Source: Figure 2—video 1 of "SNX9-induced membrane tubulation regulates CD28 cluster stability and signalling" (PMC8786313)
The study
The authors use human Jurkat T cells, activated on antibody-coated glass or by antigen-presenting cells, to study the co-stimulatory receptor CD28 and SNX9, a BAR-domain protein that binds and remodels membrane, during T cell activation.

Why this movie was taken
It is a live time course of the two proteins as a cell lands on activating glass (coated with anti-CD3ε and anti-CD28 antibodies), followed from first contact. The cell is a wild-type Jurkat T cell expressing CD28-EGFP (wild-type CD28, cyan) and SNX9-mCherry (magenta). Imaging is by TIRF, which lights only a thin layer next to the glass. Three panels show the same cell: left CD28WT, middle SNX9, right merge. The printed clock runs from 17.48 s to 774.58 s; the caption says 700 s at 100 ms intervals, which does not match the clock and number of frames, so the frame interval is uncertain. A scale bar is drawn; its length is not stated for the movie (5 µm in the matching figure).

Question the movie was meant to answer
Where and when does each protein's signal appear at the glass-facing surface, and how do the two relate in space and time?

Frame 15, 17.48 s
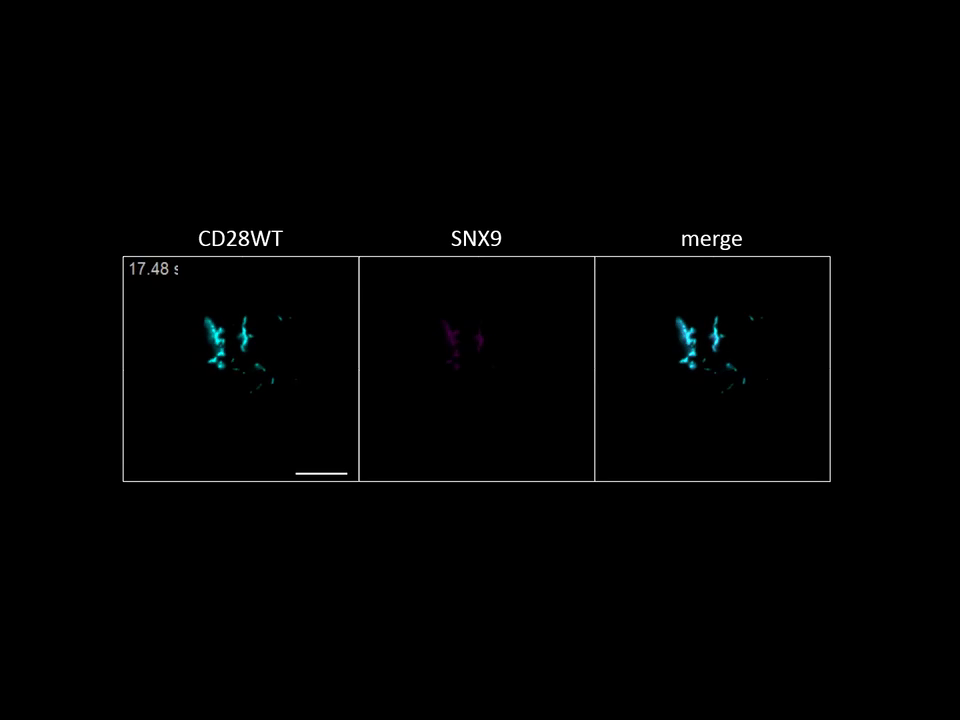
The Jurkat T cell is just landing on glass that imitates an antigen-presenting cell: anti-CD3ε engages the T cell receptor complex and anti-CD28 engages the co-stimulator CD28. In T cells generally, this pairing drives tyrosine kinase and PI3K signalling and actin-based spreading, while engaged receptors gather into microclusters, some of which are later internalised. SNX9 is cytosolic until it is recruited to membrane, where its PX-BAR module binds phosphoinositides and curved membrane and its SH3 domain binds partners such as dynamin and N-WASP, linking it to endocytosis and actin assembly. The movie asks when and where SNX9 joins CD28 as the contact matures.

The cell touches the glass only in pieces. CD28-EGFP already marks two contacts at 0 s; by 17 s they have lengthened and are joined by a scatter of small dots and rods, probably the tips and sides of microvilli or membrane folds, with the membrane between them still beyond TIRF reach. CD28 brightness here therefore reports membrane arrival as much as receptor clustering. SNX9-mCherry lags: it is essentially absent at 0 s, becomes visible in the larger contacts by about 5-10 s, and is still faint at 17 s and barely detectable at the small ones. That could be early recruitment or simply cytosol drawing close to glass that the membrane reached first, so no specific SNX9 assembly can be claimed yet.

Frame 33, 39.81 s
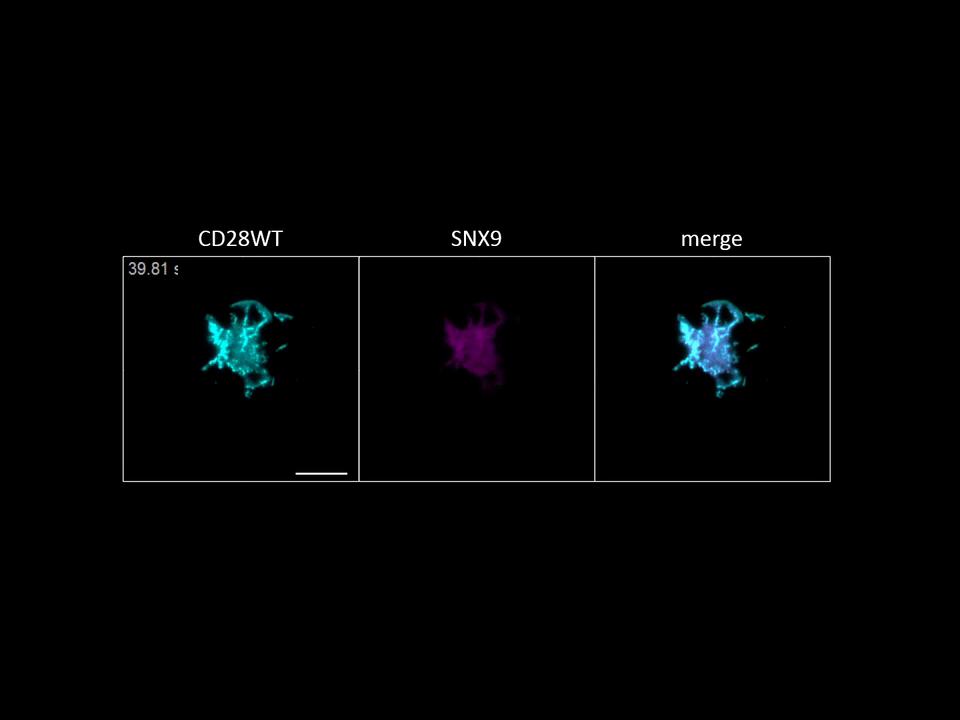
The T cell turns its scattered touchdowns into one continuous contact and begins to spread. Membrane first bridges the small contacts in a curved strip (by about 25 s), then settles between the two large contacts, closing most of the gap by about 35-40 s. From about 32 s, thin projections reach outward and an arched membrane edge joins their tips, leaving windows not yet touching the glass. Actin polymerisation downstream of receptor signalling probably drives this outgrowth, though actin is unlabelled and adhesion could help zip the membrane down.

CD28 stays brightest in the older contacts, ridges and projections, with small dots along the margin that may be early microclusters, although folded membrane could look similar. SNX9 rises as a smooth haze over the filled-in centre, is faint in the arch, and forms no distinct puncta. That mismatch fits cytosolic SNX9 entering the TIRF layer with the cell body, which thin projections hold little of, better than recruitment to CD28.

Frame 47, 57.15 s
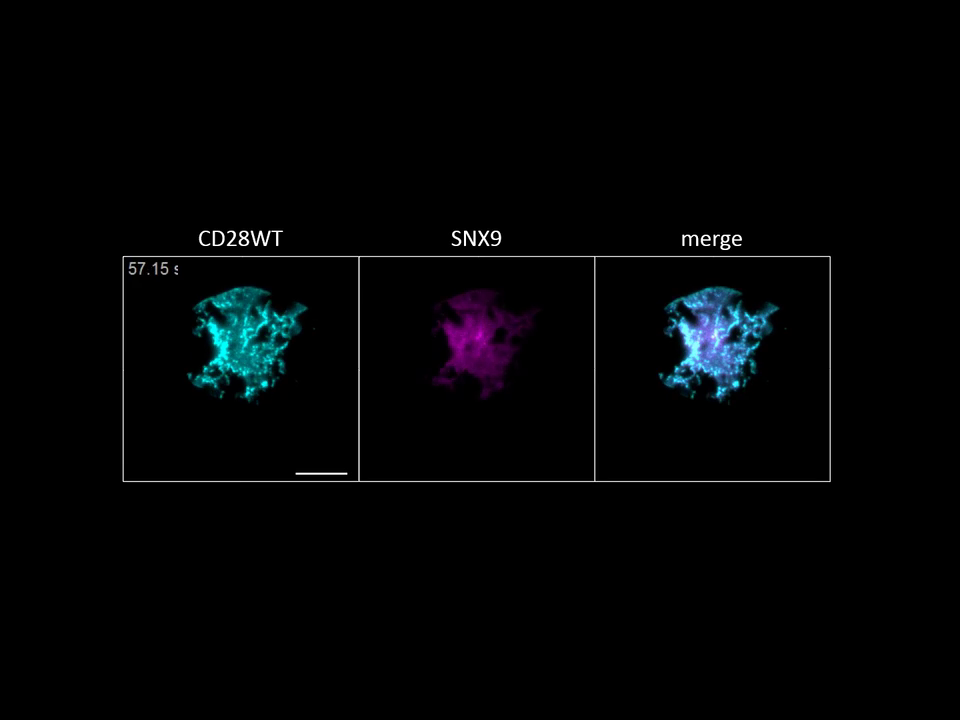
The T cell spreads outward by making new footholds ahead of its edge and then joining them to the main contact. Small CD28-marked touchdowns lengthen or widen and become linked to the contact by about 50-55 s, while the thin arch broadens into a sheet with a smooth leading margin. That margin looks like a lamellipodium, probably driven by branched actin. Some membrane windows close and others remain, so adhesion is still incomplete.

CD28 forms many more discrete dots across the newly settled membrane and sheet, in areas that were smooth or not touching before. This strengthens the case for antibody-engaged microclusters, although the older ridges could still be folds.

SNX9 haze extends into the broadened arch, supporting the view that much of this signal is cytosol. By about 55 s, however, SNX9 also brightens locally beside the central CD28 ridge, with a small focus that is still there at 57 s. This is the first hint of local recruitment, possibly to curved membrane, but a deep fold holding extra cytosol could look the same.

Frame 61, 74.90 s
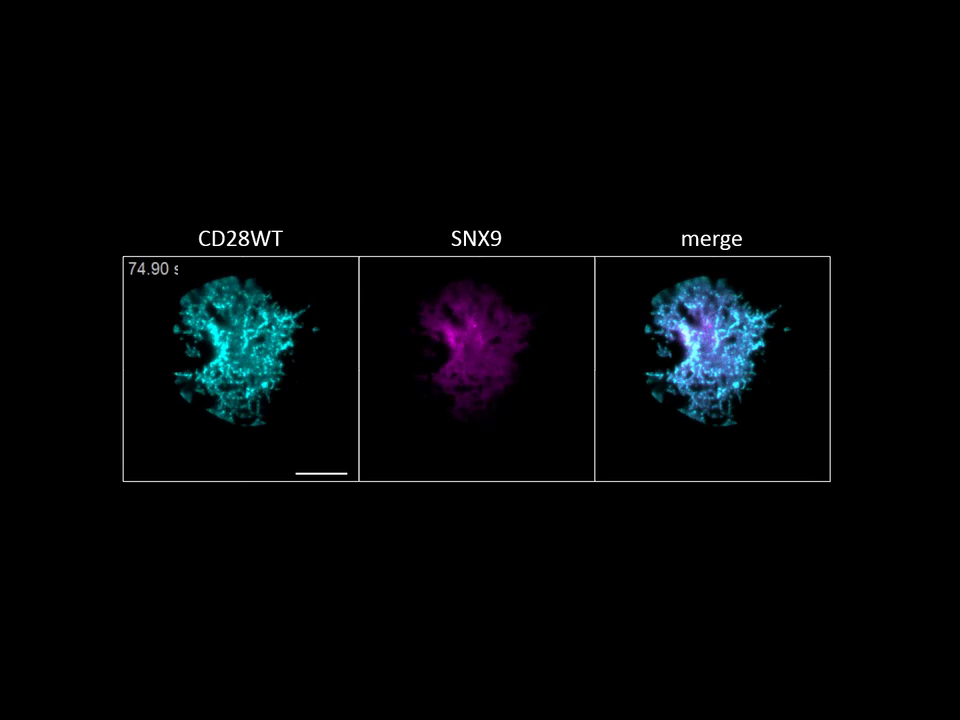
The T cell now spreads fastest on the side that had lagged. Thin CD28-bearing projections reach out there by about 65 s, and sheet-like membrane fills in between and beyond them by 70-75 s. The older lamellipodium advances more slowly, and its smooth margin splits into lobes. A flap on another flank narrows to a spike from about 65 s, so protrusion and local withdrawal or lifting coexist. Uneven actin assembly and adhesion probably explain this.

CD28 dots populate the new membrane, consistent with microclusters forming soon after antibody contact. SNX9 enters these areas only as weak haze and is nearly absent from the outermost margin.

SNX9 also forms a compact focus near the centre, distinct from the earlier one beside the CD28 ridge. It appears by about 70 s, persists at 72 s and is weaker at 75 s. With little matching CD28 enrichment, it looks more like local assembly than fold-trapped cytosol, possibly an endocytic event unrelated to CD28. SNX9 also brightens along an older CD28-rich contact, where thicker cytoplasm remains an alternative to recruitment.

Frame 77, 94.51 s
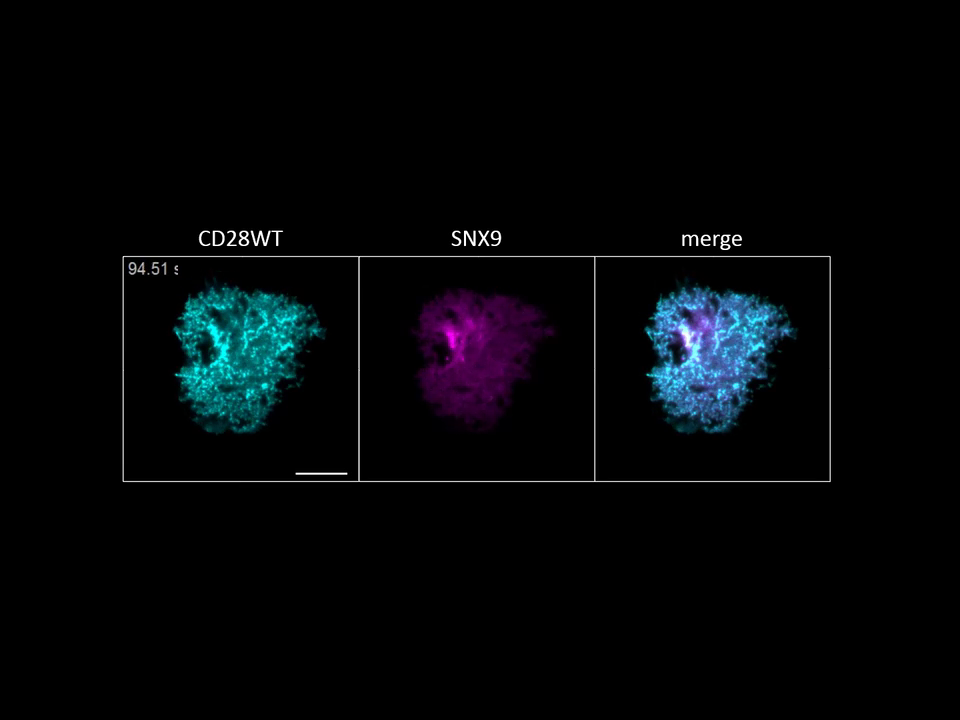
The T cell now encircles a patch of membrane that has not settled. Across the deep bay beside the brightest old contact, isolated CD28-marked footholds join into a thin strand by about 80 s, and a dotted band closes the bay into a window by 85-90 s, which then narrows. The opposite flank spreads most after 85 s and absorbs an outlying foothold by 94 s. Meanwhile, the smooth lobes of the older lamellipodium fade, probably by retracting or lifting, leaving a ragged margin dense with CD28 dots. Protrusion is thus giving way locally to a receptor-studded contact.

SNX9 haze follows the new footprint, but SNX9 intensifies along the CD28-rich ridge bordering the window, most strongly by 94 s, and partly on its window side. CD28 there does not rise comparably, so recruitment, perhaps to curved membrane, now looks likelier than trapped cytosol. A small SNX9 dot also appears at the window's edge by 94 s. The earlier central focus blurs into a diffuse patch, consistent with a transient assembly.

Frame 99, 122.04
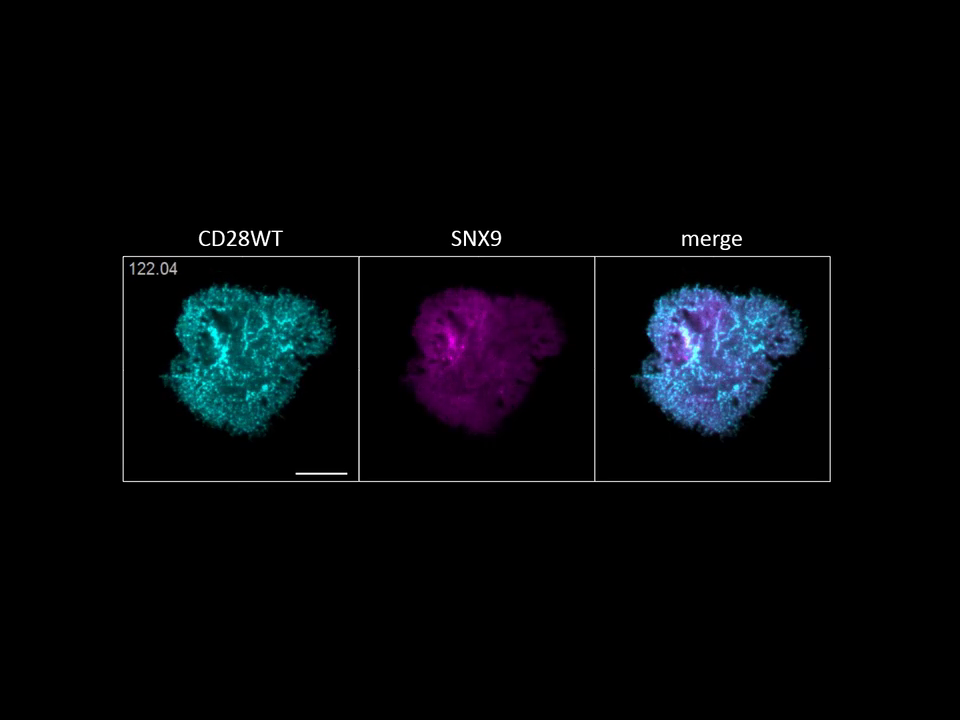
The T cell closes most of the gap it had encircled and spreads into a rounder footprint. From about 100 s, CD28-bearing strands reach from the old ridge into the unsettled window and subdivide it. By 122 s dotted membrane covers most of it, though the neighbouring gap nearer the top margin stays partly open. The two outer flanks widen steadily, and the old lamellipodial lobes are gone by about 105 s. Actin-driven protrusion and antibody adhesion probably share this work.

SNX9 redistributes as the window closes: the band along the ridge holds until about 105 s, then starts to weaken, while SNX9 dots and haze appear within the settling membrane, where CD28 is sparse. CD28 in the ridge persists, so SNX9 is not simply tracking CD28 density. This favours transient recruitment to remodelling, perhaps curved membrane, although incoming cytoplasm could supply the haze. Small SNX9 foci also come and go. One toward the far flank rises from about 105 s, peaks near 115 s and is already fading at 122 s, a time course that resembles an endocytic event, but no CD28 uptake is visible.

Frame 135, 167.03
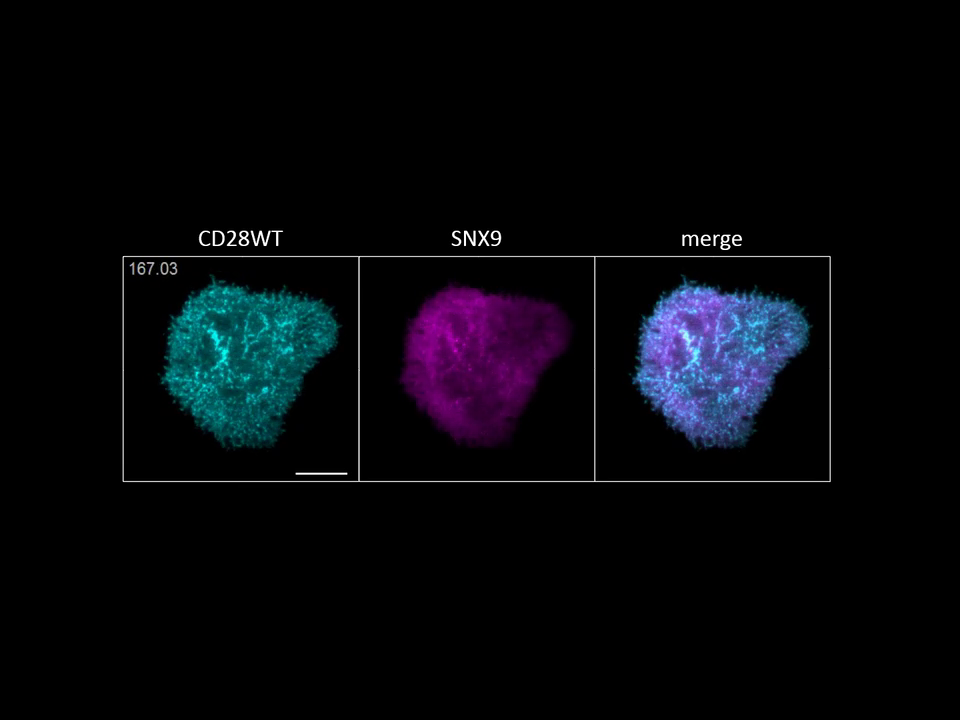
The T cell shifts from patchwork outgrowth to consolidating one contact. It fills the notches between its lobes: the one beside the old ridge closes mostly by about 145 s, and the one on the opposite flank fills from about 145 to 160 s. The residual gap beside the ridge shrinks and fills with signal, while the margin becomes a rounder rim of short CD28-bearing spikes. Actin-driven protrusion and antibody adhesion probably still work together.

CD28 dots cover the newly settled membrane, but the older ridge and strands barely move, consistent with CD28 held by immobile antibody. No wholesale inward transport is visible yet.

SNX9 on the ridge stands out less and less: its excess over the surrounding membrane falls by about half between 122 and 167 s, partly because haze fills in around it, while CD28 on the ridge dims only about a tenth. That mismatch strengthens the case for transient extra recruitment, although the ridge remains SNX9-rich. Brief SNX9 foci appear at the closing gap, and a short streak beside a CD28 strand, bright by about 145-152 s, is gone by 160 s. By 160-167 s, several small SNX9 dots lie around the ridge and centre, mostly on or beside CD28-rich spots; they may be endocytic assemblies, although CD28 uptake is not shown. Broader SNX9 haze favours the ridge side, possibly where cytoplasm is thicker.

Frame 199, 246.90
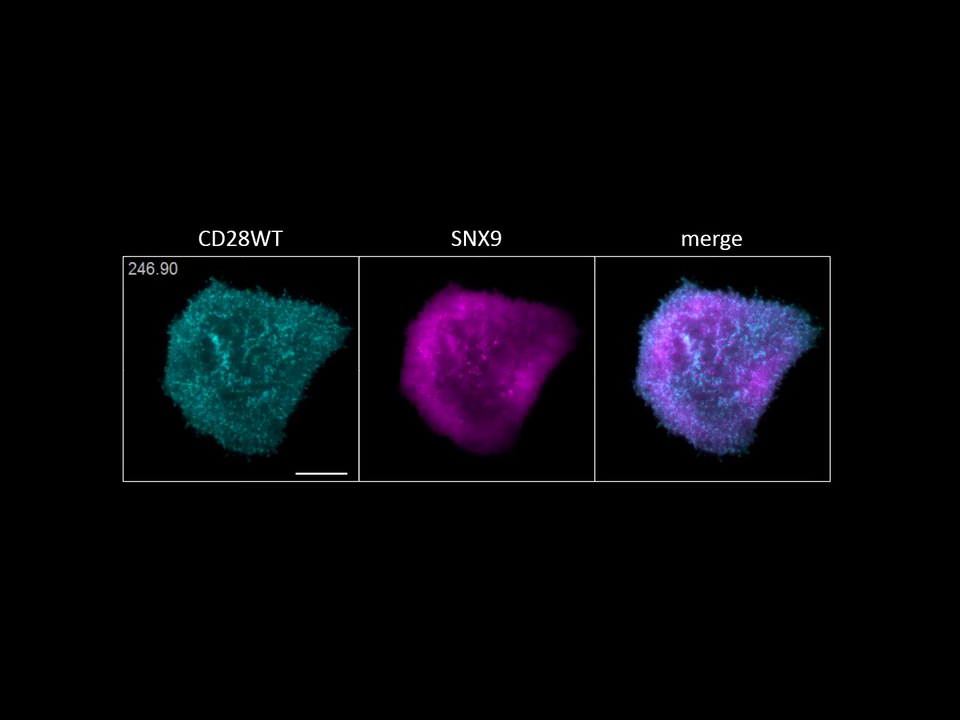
The T cell has nearly stopped spreading and now reorganises the contact it has built. Its outline barely moves after about 180 s, when one flank draws out to a point, so protrusion and retraction at the rim are probably close to balanced.

SNX9 separates into two pools. Its haze strengthens in a broad outer band, first beside the old ridge and on the opposite flank by about 195-207 s, leaving a dimmer centre. Thicker peripheral cytoplasm or recruitment to an actin-rich zone could explain this. In the centre, SNX9 dots multiply from about 200 s into a loose cluster of roughly ten, and one near the flank persists from about 219 to 247 s. They resemble endocytic assemblies, but taken together they sit on CD28 that is no brighter than the membrane around them, unlike the few dots of 160-180 s.

CD28 stays spread as small clusters, while the ridge and strands thin and dim gradually, by about a quarter on the ridge, more than the footprint as a whole. Bleaching alone should not single them out, so flattening folds or uptake could contribute. SNX9 on the ridge itself changes little as the haze rises beside it.

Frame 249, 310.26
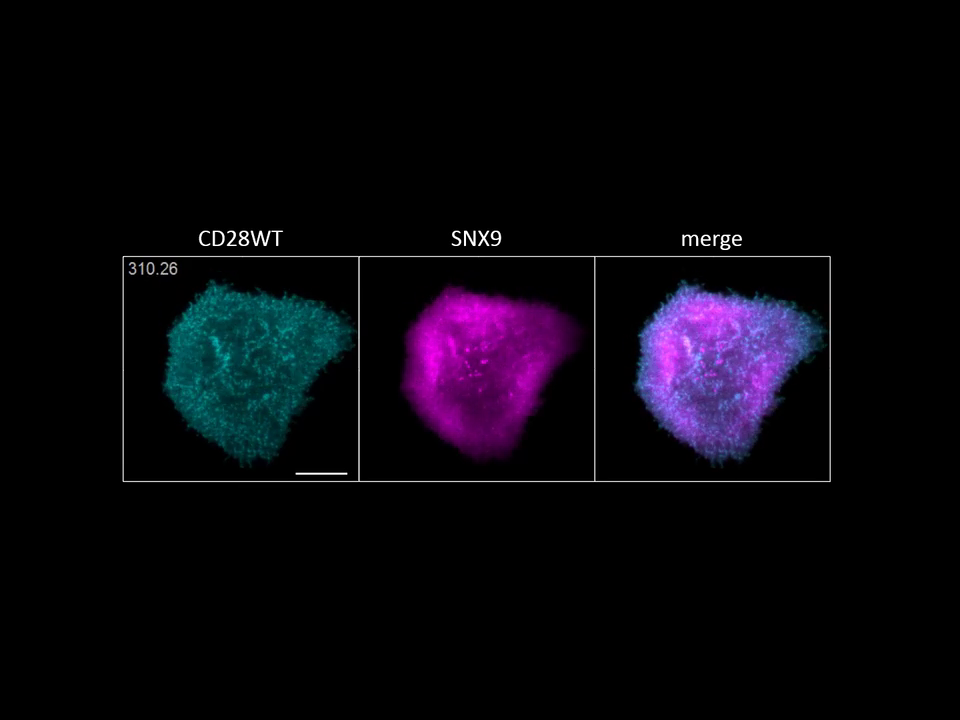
The T cell holds an almost fixed footprint while SNX9 keeps accumulating at the glass-facing side, by about a third over this minute. Its margin only ripples with short CD28-bearing spikes, apart from a slight advance on the lower flank.

SNX9's outer band intensifies beside the old ridge from about 257 s and toward the upper margin by 270 s, leaving the outermost CD28-marked rim weak. CD28 does not rise to match, so more cytoplasm near the glass or recruitment to a peripheral actin- and phosphoinositide-rich zone is likelier than simple CD28 binding.

Several central SNX9 dots stay near the same positions for the whole minute, some since about 200 s, and the flank dot also persists. In clathrin-mediated endocytosis elsewhere, SNX9 peaks within seconds of scission (about 12 s after it, PMC3062526), so such longevity suggests stable tubules, stalled or repeatedly used endocytic sites instead. By 300-310 s some dots brighten and elongate or join, perhaps as tubules grow. CD28's ridge and strands slowly fade. One or two dots lie on the CD28 strand, but most still lack CD28 partners, so uptake remains unproven.

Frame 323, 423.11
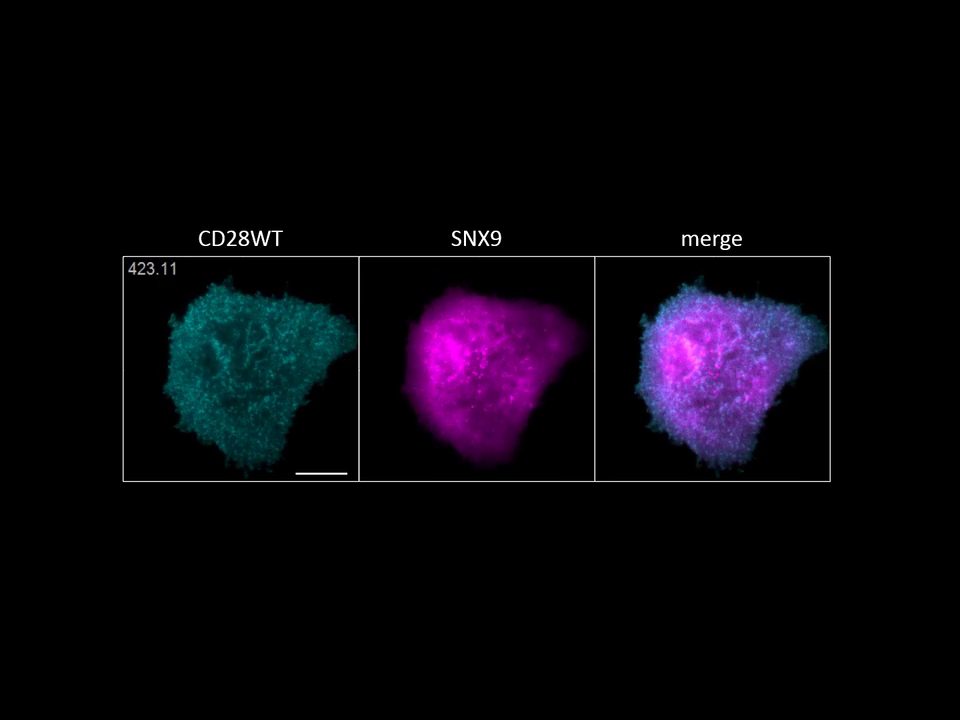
The T cell keeps its footprint while SNX9 shifts inward. SNX9 at the glass peaks for the whole contact at about 370 s and has begun to fall by 423 s. The band along the upper margin weakens, and the band beside the old ridge broadens toward the ridge from about 340 s, becoming a bright patch around it by 355-370 s that is still there at 423 s. The opposite flank's haze peaks around 340-370 s, then fades and leaves discrete SNX9 dots. The outer band was therefore a passing state, perhaps following moving cytoplasm or a contracting actin zone. The clock jumps from 377 to 399 s, so the turning point itself may be unseen.

CD28 is sparse around the ridge where SNX9 is strongest, although the thinning ridge itself remains. Membrane lifting alone should dim both proteins, so this mismatch favours SNX9 recruitment or thicker cytoplasm over simple CD28 binding. Local CD28 uptake could also deplete it, but no CD28 departure is visible.

Some central SNX9 dots hold their places through this whole interval, drifting only slightly, while shorter-lived ones come and go among them and more appear beside the patch and on the flank. Stable SNX9-coated sites and repeated assembly therefore probably coexist, still mostly without CD28 enrichment.

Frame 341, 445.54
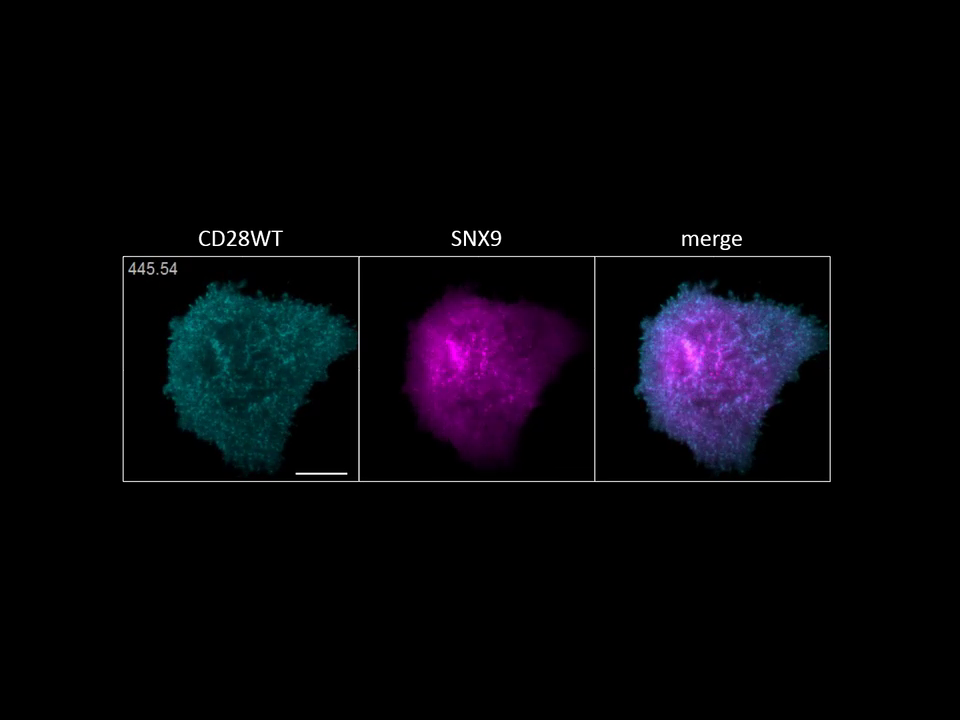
The T cell loses much of its broad SNX9 haze and leaves SNX9 concentrated on a few central structures. Haze weakens on the opposite flank from about 425 s, then across the footprint, by about a quarter overall by 445 s; the abrupt drop at 443-445 s is partly an imaging step, since each signal drops uniformly by about a tenth every 20 s or so. The patch around the old ridge narrows to an elongated streak lying along the CD28-rich ridge. CD28 falls by less than a tenth, so wholesale membrane lifting is unlikely. Cytoplasm receding from the glass, or SNX9 release from the broader membrane, fits better.

What remains looks membrane-bound. The ridge stands out mainly because haze around it goes: its SNX9 excess over the surroundings changes far less than the haze does. Central SNX9 dots persist in rows roughly along the CD28 strand, while flank dots fade. The ridge and strand overlap with CD28, but the dots as a group match CD28 only slightly better than chance. SNX9 is probably held on curved folds or tubules, but a fold could enrich both proteins without binding, and no CD28 uptake is visible.

The footprint stays nearly fixed, apart from slight indentation of the flank between its pointed corner and lower lobe.

